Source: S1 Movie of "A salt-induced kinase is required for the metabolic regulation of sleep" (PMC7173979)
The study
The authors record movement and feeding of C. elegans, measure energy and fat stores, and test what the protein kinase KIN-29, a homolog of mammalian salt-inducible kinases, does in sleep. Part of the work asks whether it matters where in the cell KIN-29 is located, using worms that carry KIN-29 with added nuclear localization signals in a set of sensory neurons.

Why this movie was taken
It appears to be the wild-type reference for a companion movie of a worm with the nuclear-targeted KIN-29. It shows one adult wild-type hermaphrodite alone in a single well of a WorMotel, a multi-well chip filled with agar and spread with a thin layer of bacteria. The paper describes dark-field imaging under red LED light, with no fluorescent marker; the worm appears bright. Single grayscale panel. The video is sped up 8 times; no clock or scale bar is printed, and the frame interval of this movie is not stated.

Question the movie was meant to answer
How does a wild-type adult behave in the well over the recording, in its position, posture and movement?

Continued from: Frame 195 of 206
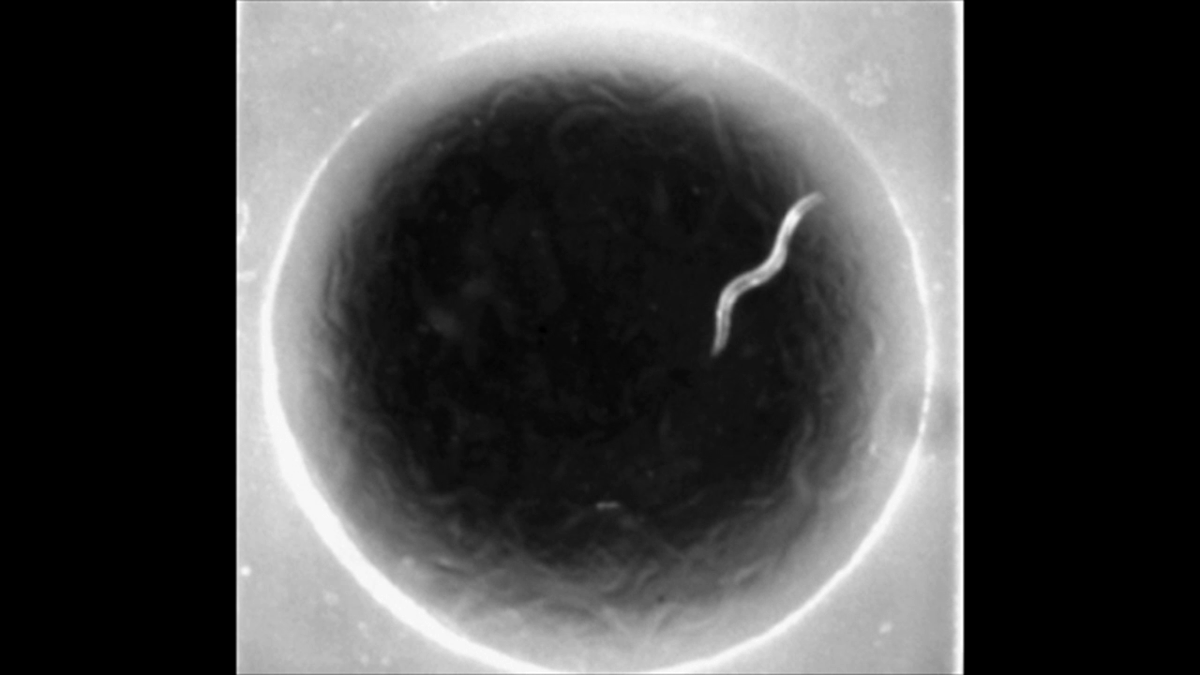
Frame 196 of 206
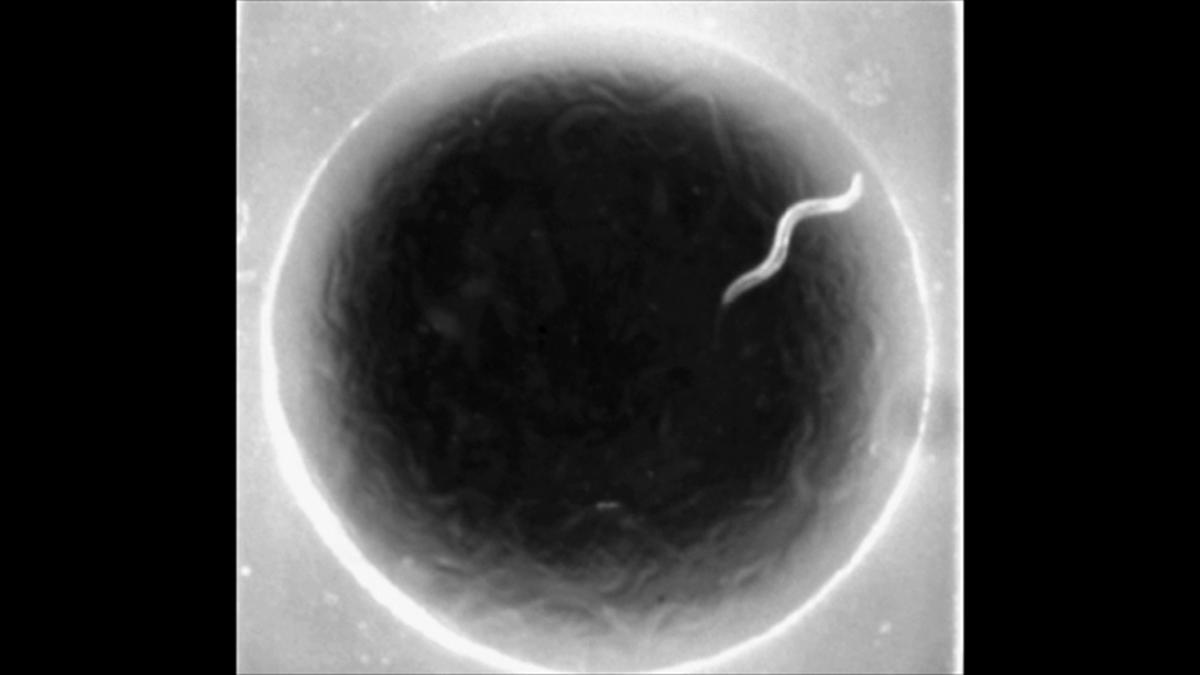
The worm continues its forward run almost to the well wall, so AVB/B-type drive probably still dominates and the animal remains awake. Tail and head both advance by about a quarter of a body length. The bend that had formed behind the head stays near the same place on the agar but now shapes the anterior trunk, while the older mid-body bend lies farther toward the tail. The tail has been drawn into the curve left by the rear trunk, with a faint line behind it that is probably a furrow, although the fine tail tip could contribute.

The head, which had been turning toward the wall, now hooks the opposite way and points more along it. Head and neck muscles have therefore made the next alternating bend. This could be ordinary undulation, but so close to the wall, touch or slope could also be steering the worm. The uninterrupted crossing favours roaming further; whether it will follow the wall is not yet clear.

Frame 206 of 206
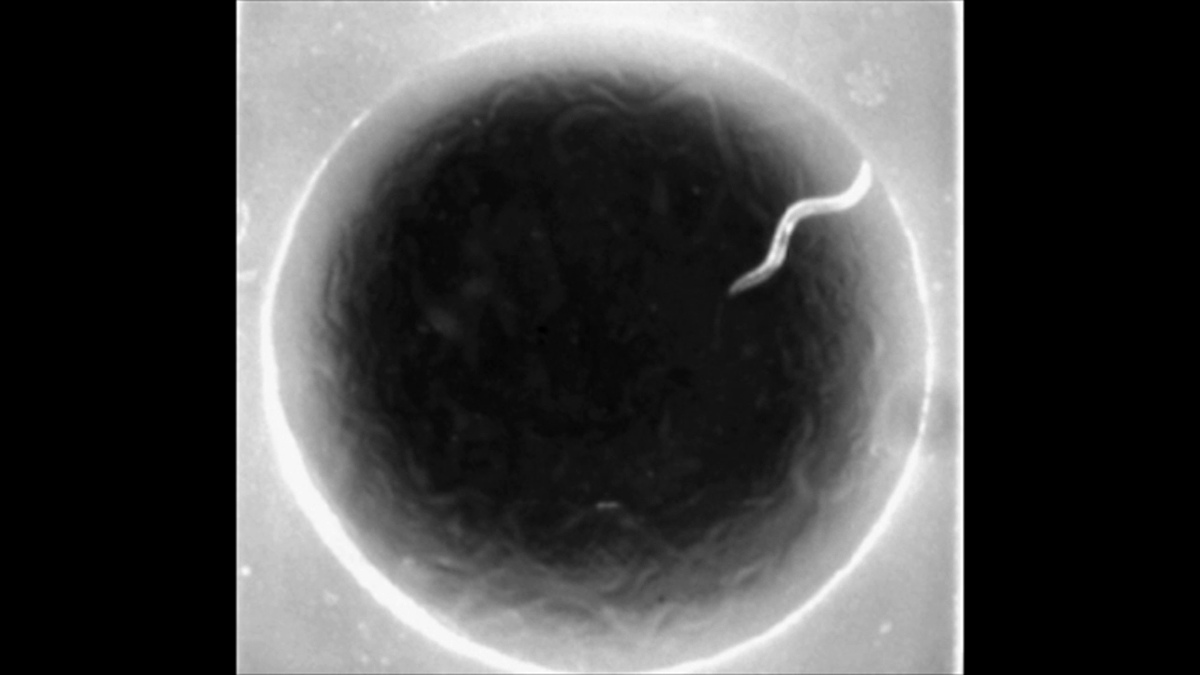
The worm slows at the well wall but is still moving forward. Head and tail both advance in small steps, by only about 5–8% of a body length, while the trunk bends stay nearly fixed on the agar. AVB/B-type drive therefore probably persists more weakly, with the wall possibly adding resistance. The head tip reaches the rim, and its hook broadens into a bend of the anterior trunk that carries the head more along the wall than into it. Touch or slope may have slowed the worm, but no reversal follows, and the hold is too short to indicate quiescence.

The faint line stays in place as the tail moves away, so it is a furrow rather than the tail tip.

Overall, this wild-type adult ran into mid-well, dwelt there with small reversals and head bends, then crossed to the opposite edge. It showed pauses but no sustained quiescence. Feeding was never resolved, and KIN-29's role can only be judged against the companion movie and replicate worms.

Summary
A crawling worm contracts dorsal and ventral body-wall muscle alternately. Head and neck motor neurons make new bends, and trunk motor neurons pass them along the body. The balance between forward (AVB/B-type) and backward (AVA/A-type) drive probably sets direction, although no neuron was imaged. Times are frame numbers. Each camera image is held for three or four frames, giving about 55 distinct images. If the file plays at 30 frames per second, the stated 8-fold speed-up would make them one second apart and the recording about a minute long, but this is inferred.

From frames 1 to 31 the adult crawled forward from the well edge into the middle, at about a fifth of a body length per image. From about 35 to 150 it stayed there. It reversed by about a fifth of a body length by 46, crept forward to 80, slipped back until about 114, edged forward again, reversed briefly at 136 and then moved mainly its head. It was nearly still at about 69–80 and 88–95. Its trunk kept almost the same bends on the agar, so the worm mostly slid back and forth along one short track. It advanced again from 151 and ran forward by 163–170. It reversed briefly by 178, recovered by 181, and crossed to the opposite wall by 196. By 206 it had slowed with its head at the rim.

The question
The movie answers the question clearly for this worm and recording, but only partly for wild-type behaviour. The worm changed position from one edge (frame 1) to mid-well (31) and then to the opposite wall (206). It kept a sinuous crawling posture throughout, somewhat flatter around 135. Its movement alternated between forward runs (1–31, 151–170, 181–196) and local dwelling with reversals and head bends (35–150).

Every camera image differed detectably from the one before, even in the stillest stretches, so the worm slowed but did not become quiescent. In the companion movie, the worm with nuclear-targeted KIN-29 kept most of its body in one place beside the wall, much of it held rather straight. It moved at times, but showed no detectable change over about 16 successive images (roughly frames 118–180).

Feeding was not resolved. One awake worm watched for so short a time cannot give a sleep amount, and one worm per genotype cannot show what KIN-29 does.

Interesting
1. The head bent repeatedly while the trunk stayed almost still (about 136–150). Head and trunk motor circuits may be partly uncoupled during dwelling. The movement is clear; the cause is a guess. Calcium imaging of RMD, SMD, AVB and AVA, with pumping scored at higher magnification, could test this.

2. The trunk held nearly the same bends on the agar from about 31 to 136 despite small slides both ways. The groove and fluid film may hold posture passively, or muscle tone may maintain it. Tone is plausible: activating the neuron RIS stops locomotion while posture and muscle tone are kept (PMC6736843), and static bends in sleeping larvae are actively maintained (PMC4099128). I am confident of the low slip, not of the mechanism here. Optogenetic muscle relaxation, or firmer agar, could separate these.

3. Tracks look densest near the periphery, yet this worm dwelt mid-well and slowed at the wall. Worms may use the edge mainly for travel, or bacteria may be unevenly spread. Confidence is low, because edge lighting may reveal tracks better and only one visit was seen. Long position maps with measured lawn density, and touch-defective *mec-4* worms, could test this.

